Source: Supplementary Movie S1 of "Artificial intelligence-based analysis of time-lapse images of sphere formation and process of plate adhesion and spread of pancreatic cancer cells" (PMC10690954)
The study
The authors culture human pancreatic ductal adenocarcinoma cell lines, classed as epithelial or mesenchymal, in 3D, film them, and measure areas in the images with deep-learning software.

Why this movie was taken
It belongs to the sphere-formation part of the study. About 3,000 cells were seeded in growth medium in one well of a round-bottom, low-attachment 96-well plate. From its place in the text the line should be an epithelial one, possibly PK-8, but the frames do not name it. There is one panel, in greyscale transmitted light with no fluorescent marker, taken with a 10x objective at 15-min intervals. The printed clock (hours:minutes) runs from 0:00 to 60:45. No scale bar is visible. Movie frames are repeated, so many consecutive ones are identical.

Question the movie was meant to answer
How do the arrangement of the cells and the area, outline and surface of the cell group change over about 60 h, and when?

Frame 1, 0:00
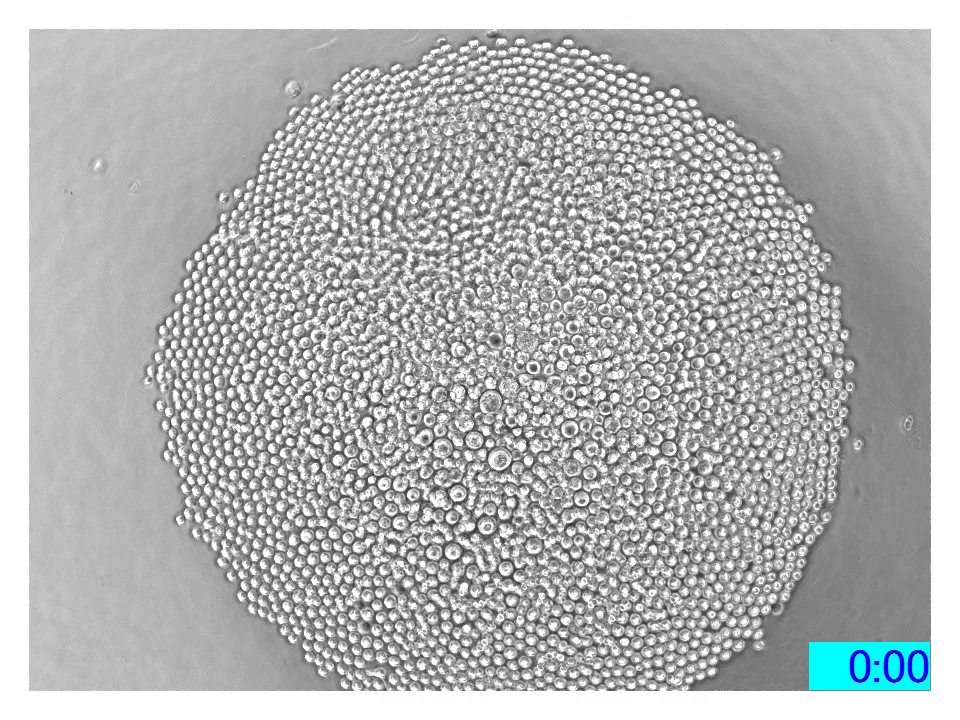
The pancreatic cancer cells start as a loose sediment of separate, rounded cells, gathered by the well rather than by their own adhesion. About 3,000 were seeded, and because the low-attachment surface denies their integrins a foothold, gravity and the curved floor have probably rolled them together into this disc. Nearly every cell is still round with its own bright phase rim. Toward the margin the cells lie in a single, almost hexagonal layer, the packing expected of similar spheres settling in a bowl. Toward the centre they are less ordered and partly overlap, with some much larger cells and some granular ones; the latter may be damaged, but nothing here tests viability. A few stragglers lie outside, and the lower margin runs out of the field.

In other epithelial cancer lines, cells brought together like this first touch through integrins and matrix fibres, then build E-cadherin junctions coupled to cortical actin; actomyosin tension then draws the aggregate into a compact spheroid. Neither adhesion molecules nor force can be seen directly here. The movie will instead test whether and when cell outlines merge, the disc's area shrinks and its edge smooths, with proliferation and death possibly altering area as well.

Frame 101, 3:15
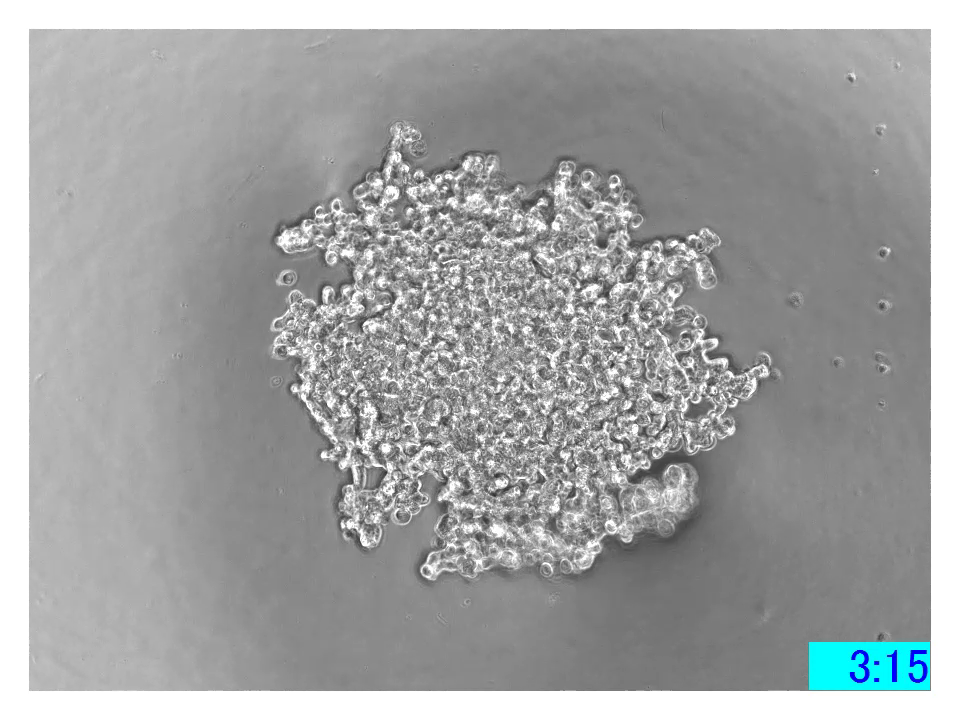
The cells have stuck to one another and begun pulling, turning the loose sediment into a cohesive but ragged aggregate. For about the first hour the disc barely shrinks. By 1:30 gaps open within it as cells bunch into short chains and clumps, although its margin has hardly moved; neighbours attach and draw together locally first. The linked network then retracts, fastest between 1:30 and 2:15 and more slowly afterwards, and its area falls to well under half.

Division cannot shrink the group, and no mass loss of cells is seen, so the cells are probably stacking into several layers. One marginal lobe rounds into a thick, out-of-focus mass, as if folding upward. Gravity may help, but sliding down the bowl would not tear gaps; actomyosin tension across new contacts probably does. Whether integrins or E-cadherin form those contacts is unresolved. Many cells still keep rounded outlines and the edge is lobed, so this is aggregation, not yet tight compaction.

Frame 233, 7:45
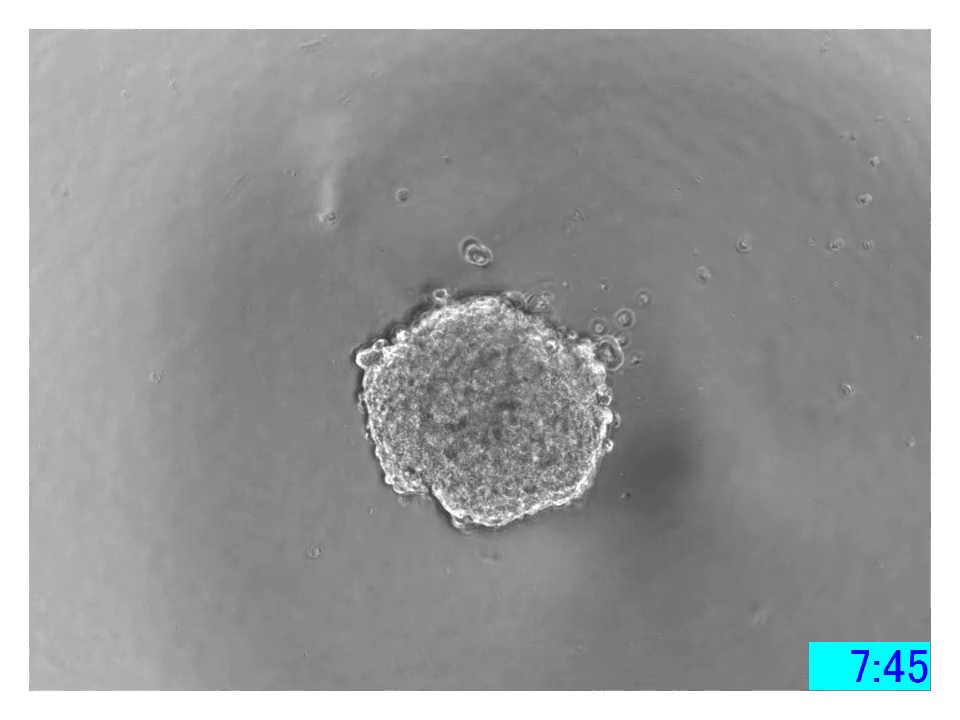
The pancreatic cancer cells have passed from aggregation into compaction, turning the ragged sheet into a thicker, nearly round spheroid with about a third of its 3:15 area. Contraction is fastest until about 5:00, then slows without stopping. Cell outlines fade in the interior first, while rounded cells persist at the margin, so neighbours are probably flattening against one another as contacts widen. Stacking also blurs outlines, and the darkening centre fits a thicker mass.

The marginal chains and the thick lobe are drawn into the body rather than shed, and the edge becomes a smooth, bright rim by 6:15 to 7:45. This is how a cohesive tissue under surface tension behaves; in three mammary epithelial lines, blocking E-cadherin or actin assembly prevents or impairs spheroid formation (PMC6361217), but neither can be seen here. One cleft between lobes narrows but remains, so rounding is incomplete. Outside cells move inward, and a few gather at the rim; they lack visible links to the mass, so they are probably sliding down the bowl.

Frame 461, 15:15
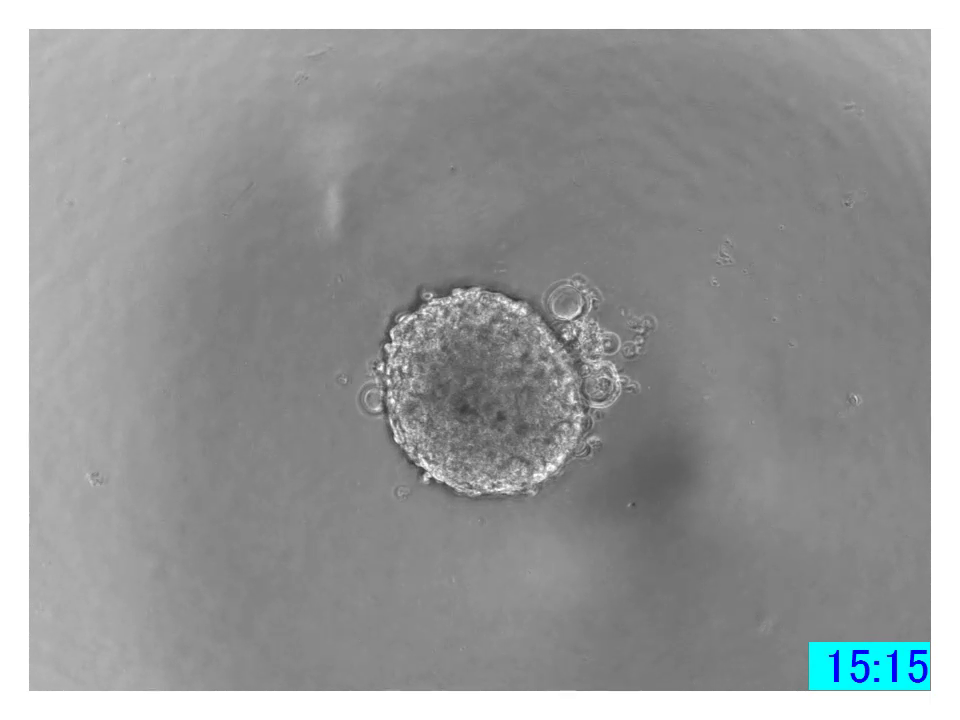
The pancreatic cancer cells finish most of their lateral compaction: the spheroid loses roughly another quarter of its projected area, nearly all by 12:45, then holds almost steady. The remaining cleft closes by about 9:00 and the outline becomes nearly round, as expected if cohesion and cortical tension even out the surface. The plateau probably marks a balance between that tension and the cells' resistance to further squeezing, though proliferation could offset some shrinkage. The centre darkens while the margin stays bright, and it goes on darkening after the area levels off, so the mass is probably still thickening or packing more densely when its outline has stopped shrinking. Small rounded cells still stud the surface, so the outer layer is not fully flattened.

Stragglers and granular material collect mainly along one flank by 11:30 but remain outside the body, so reaching the spheroid is not enough to join it. Several large, pale, thin-rimmed spheres appear there, and another on the opposite side. At least one encloses a granular body, as if a cell has lifted its membrane into a large bleb. They are probably swollen or blebbing, dying cells that cannot form junctions, but fluid-filled vesicles are possible without a viability marker.

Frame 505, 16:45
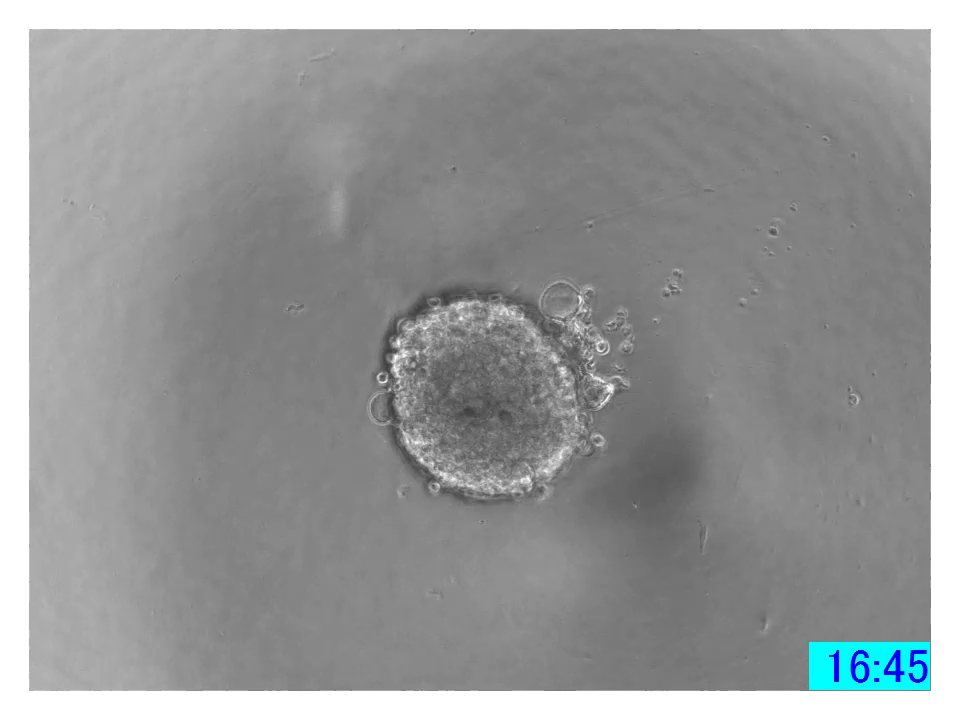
The pancreatic cancer spheroid holds its compact form, while one of the swollen spheres at its flank is pulled out of round. The body keeps nearly the same area and outline, supporting a balance between cohesive tension and resistance to squeezing. Its softer texture and more beaded edge at 16:00 and 16:45 come from a focus shift, not from cells loosening.

The flank sphere, about three times the width of neighbouring rounded cells, encloses a granular body. It is round at 16:00, indented at 16:15, and by 16:45 drawn to a bright point at the side where small beads attach. It was round in the same low plane at 16:00, so the change of shape is real, but its width is about the same and the granular contents remain, so a burst or collapse is not shown. The beads may tug on it, or its wall may have lost some tension as fluid leaked. A cell with its membrane raised into a large bleb, or a cell pressed against a fluid-filled vesicle, would both fit; whether it is dying is untested. The other two prominent spheres stay inflated, so the change is local, with no visible damage to the spheroid.

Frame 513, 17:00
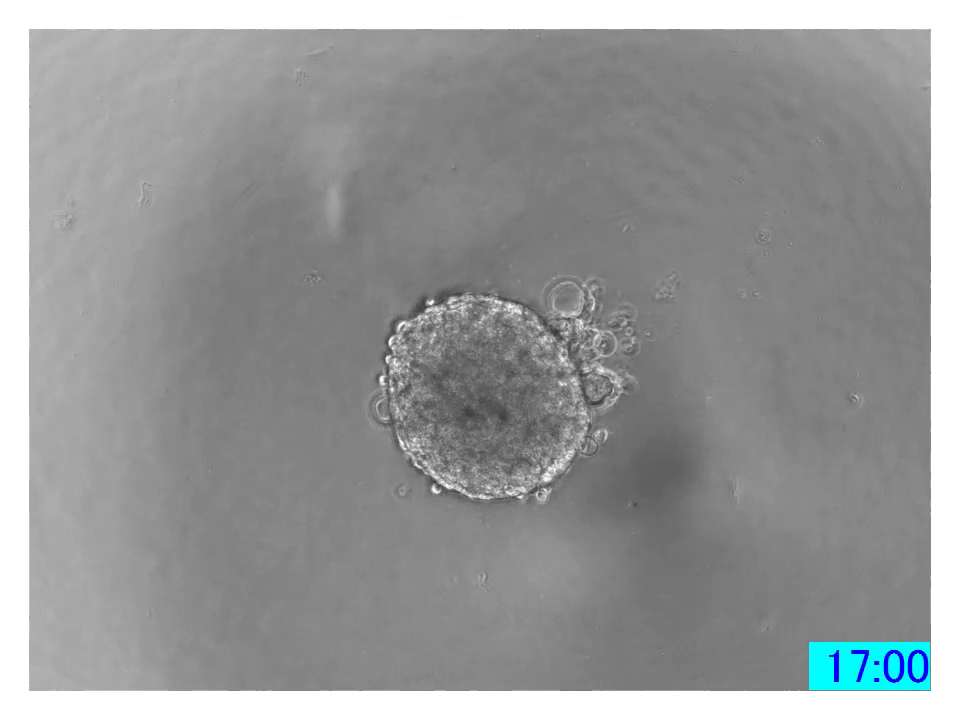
The pancreatic cancer spheroid holds its compact state over these 15 minutes, with no sign that its cells are pulling tighter or letting go. Its smoother rim and slightly wider outline come from refocusing above the well floor, probably near its widest level, so they do not show growth or sudden smoothing.

The new plane does help place the loose cells. Rounded cells along the flank opposite the cluster stay crisp while material on the floor blurs, so they probably cling to the side of the body, held by some adhesion but not yet flattened into its surface. Many cells in the cluster blur, which fits their resting lower down, beside the spheroid rather than built into it.

The misshapen flank sphere is still there as a granular body with a kinked but complete edge, inside a wavy outer contour that points toward its attached beads. It has therefore kept its contents and been deformed rather than emptied. The other two large spheres remain round, so their walls still hold.

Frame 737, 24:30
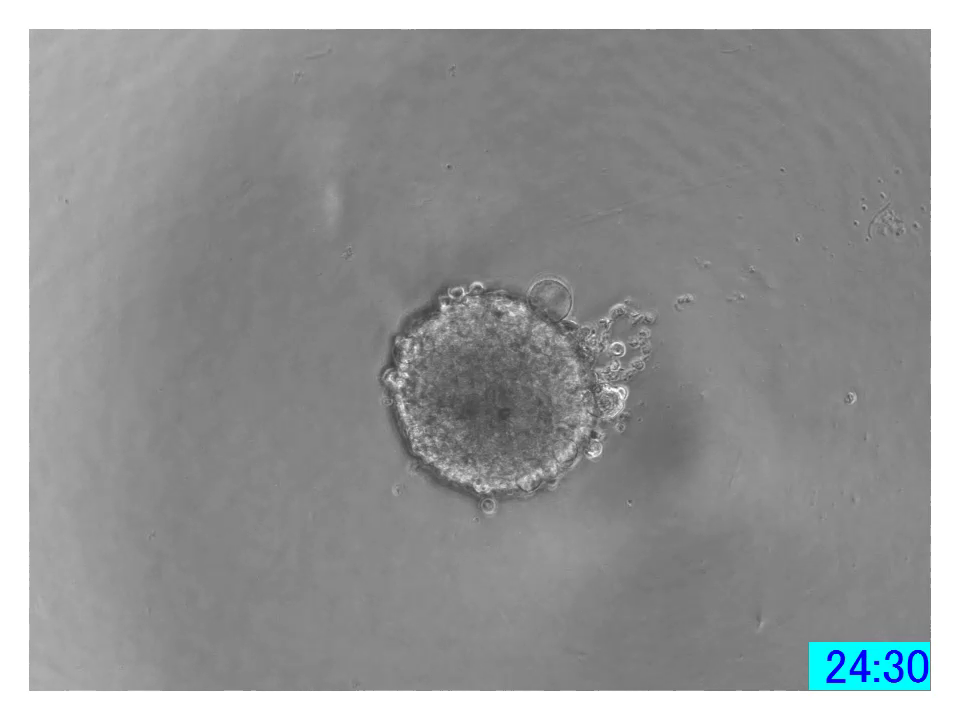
The pancreatic cancer spheroid has settled into a steady outline: over seven and a half hours its area and near-circular shape hardly change, which fits the proposed balance between cohesive tension and resistance to squeezing. Its interior, however, keeps darkening until about 22:00 against an unchanged background, so the mass is probably still growing thicker or denser. Elsewhere, aggregates of two mammary lines were still disc-shaped at 24 h and rounded up later (PMC6361217), so constant area does not rule out added volume. Rounded cells still dot the surface, so the outer layer has not become smooth. The darker outer halo at 24:30 comes from refocusing toward the floor.

The thin-walled spheres behave differently. The one opposite the cluster shifts along the flank, narrows to a crescent by 22:30 and is gone by 23:00; it probably emptied or ruptured, though it could have slipped underneath. The largest stays inflated.

The misshapen flank sphere is flattened against the body around 18:00, then rounded again from 19:30 to 23:15, with its granular contents present throughout. It is therefore probably one cell or cell-vesicle pair that is squeezed and relaxes. The neighbouring cluster persists outside as small beads and strands, probably fragments of dying cells that the spheroid does not incorporate.

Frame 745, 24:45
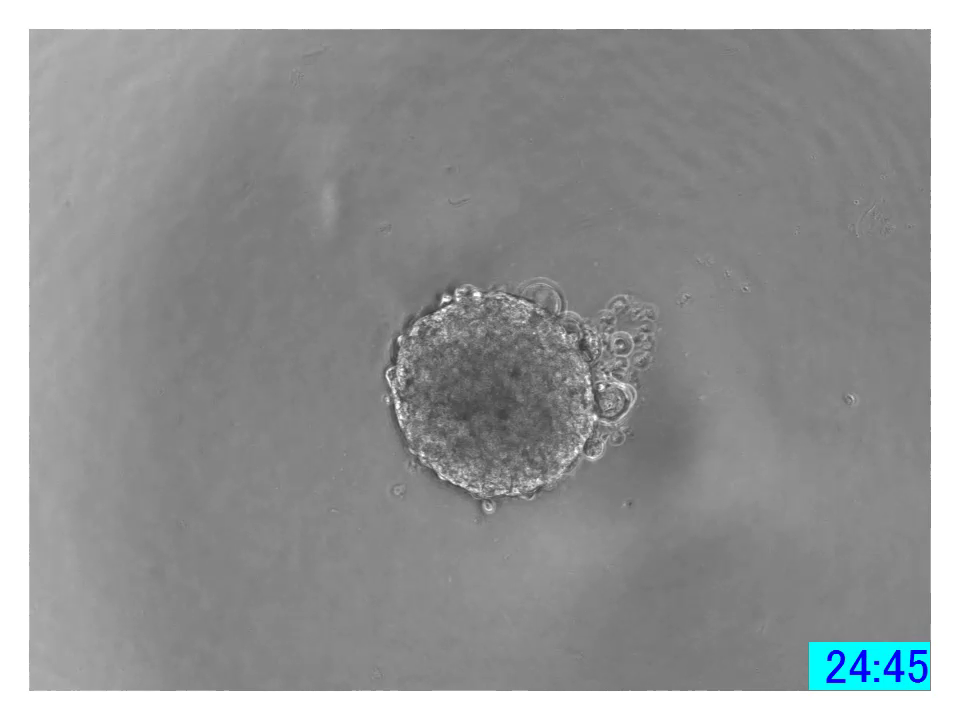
The pancreatic cancer spheroid stays in its compact state, with no resolvable change in area or circularity over these 15 minutes. Its crisper rim and the loss of the darker halo come from refocusing upward, as the debris on the well floor blurs, so they do not show that the surface cells have suddenly flattened. Small rounded cells still stud the margin.

The higher plane is more informative about the flank sac, which appears as a granular, rounded body inside a smoother outer contour, much as it did before it was deformed. This fits a cell with its membrane lifted into a large bleb, or a cell lying against a fluid-filled vesicle; overlap could also produce it. Because it looks smaller, brighter and more angular in the lower plane only 15 minutes earlier, part of its apparent change of shape depends on the level viewed.

The largest thin-walled sphere blurs but keeps its curved outline, so it probably remains inflated, lower beside the body. The neighbouring cluster also stays outside, still unincorporated.

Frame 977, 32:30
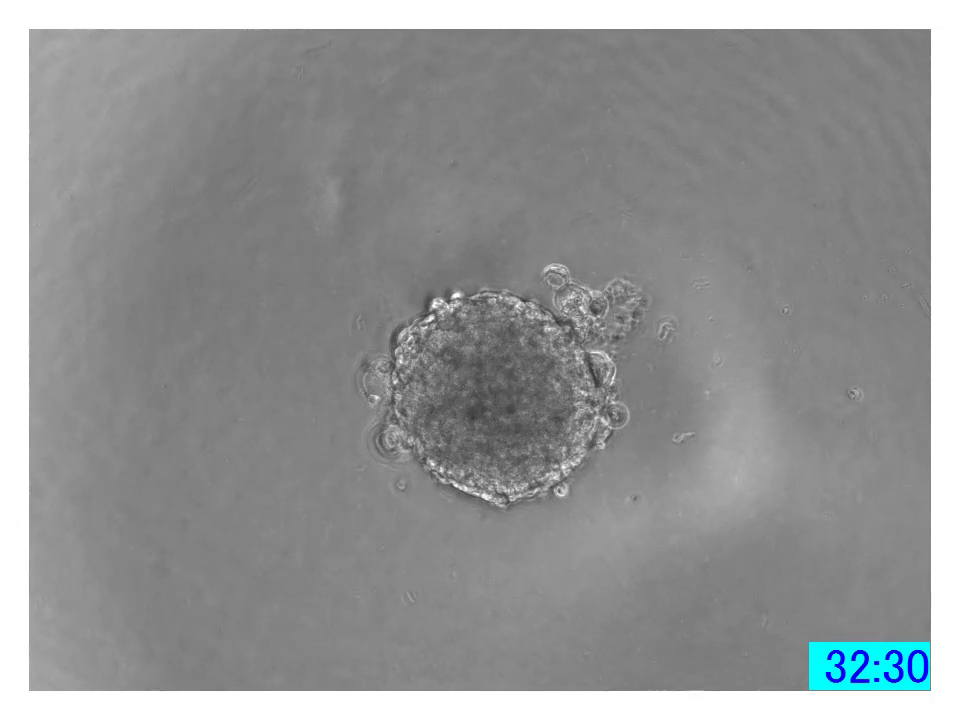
The pancreatic cancer spheroid stays compact but may be starting to enlarge: its area drifts up by roughly 5 to 10%. Division could now be slightly outpacing loss and packing, but cells may also be relaxing, and focus contributes to the measured edge. The outline remains nearly round and beaded with cells.

Between 28:30 and 31:15 the flank sac and small cells on the lower margin shift the same way around the body, then partly return by 32:30. The spheroid probably turns slightly as one cohesive mass, carrying attached cells; the looser cluster stays outside.

The thin-walled spheres keep turning over. The largest gives way to a smaller one by 26:00, probably by leaking or rupturing. The flank sac holds its granular body until 31:15, but by 32:30 only a flattened, clear pocket remains, suggesting that it burst or emptied. Pale spheres become conspicuous on the opposite flank from 31:15, either newly swollen or exposed by the turn.

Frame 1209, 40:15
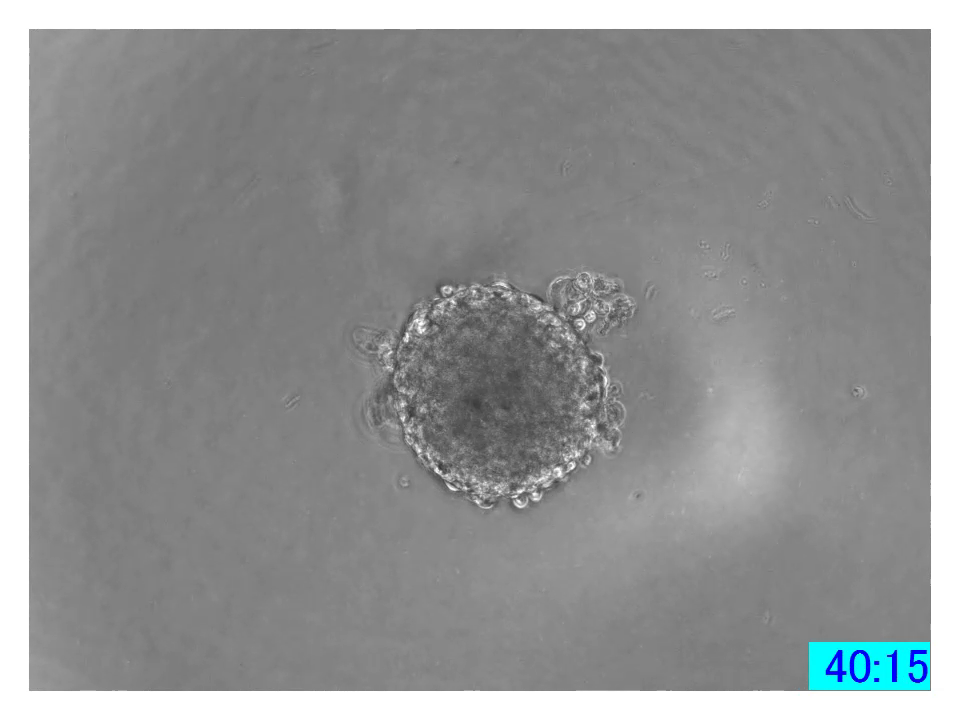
The pancreatic cancer spheroid stays within a few percent of its 32:30 size, still slightly above 24:30, while its surface keeps remodelling. Its interior darkens by about another 5% relative to the medium, so the mass is probably becoming thicker or denser; the near-steady outline therefore does not show that division and loss are matched.

The outer cells become less flush: from about 36:15 more rounded, bright cells bead the lower margin, and they persist to 40:15. They could be rounding for mitosis, loosening before shedding, or loose cells attaching; focus may exaggerate them, and no division is resolved.

The flank pocket narrows to a thin wedge by 35:00 and a flat crescent by 37:45, supporting the idea that it emptied and its wall settled against the body. Below it, the thin-walled sphere already present at 32:30 is most conspicuous from 36:15 to 39:00, then gives way to smaller lobes by 39:30, so blebbing or vesicle turnover probably continues. The outside cluster rearranges into a tighter group with several bright, round bodies but still does not merge, suggesting weak adhesion to the spheroid.

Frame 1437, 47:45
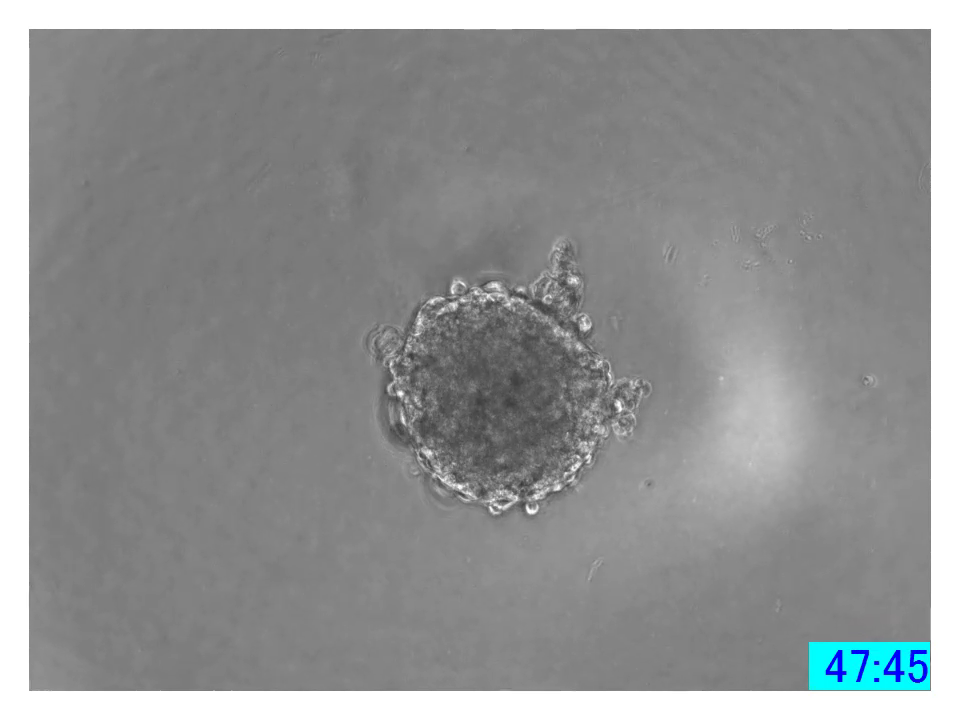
The pancreatic cancer spheroid stays compact while loosely held cells rearrange around it. Its area rises by only about 3%, too little given the variation in its edge to tell slow growth from slight relaxation, and its interior darkens only slightly. Nothing here reports division or loss separately.

The outside cluster swings along the rim while staying in contact, from a broad tuft at 40:15 to a narrow projection by 46:30. My description of it as simply outside and weakly adherent needs refining: a few cells at its base probably hold on and act as a hinge. By 46:30 a bright round cell sits separately beside that base, perhaps left behind on the spheroid. The smaller flank tuft also stands out more from about 44:45.

Both tufts and the lower beads shift the same way round, suggesting a slight turn of the body. The larger cluster moves further, so it also pivots, perhaps pushed by fluid flow. On the opposite flank, a pale sphere flattens into a thin crescent, probably emptying or being repositioned, while a small vesicle-bearing tuft stays attached nearby.

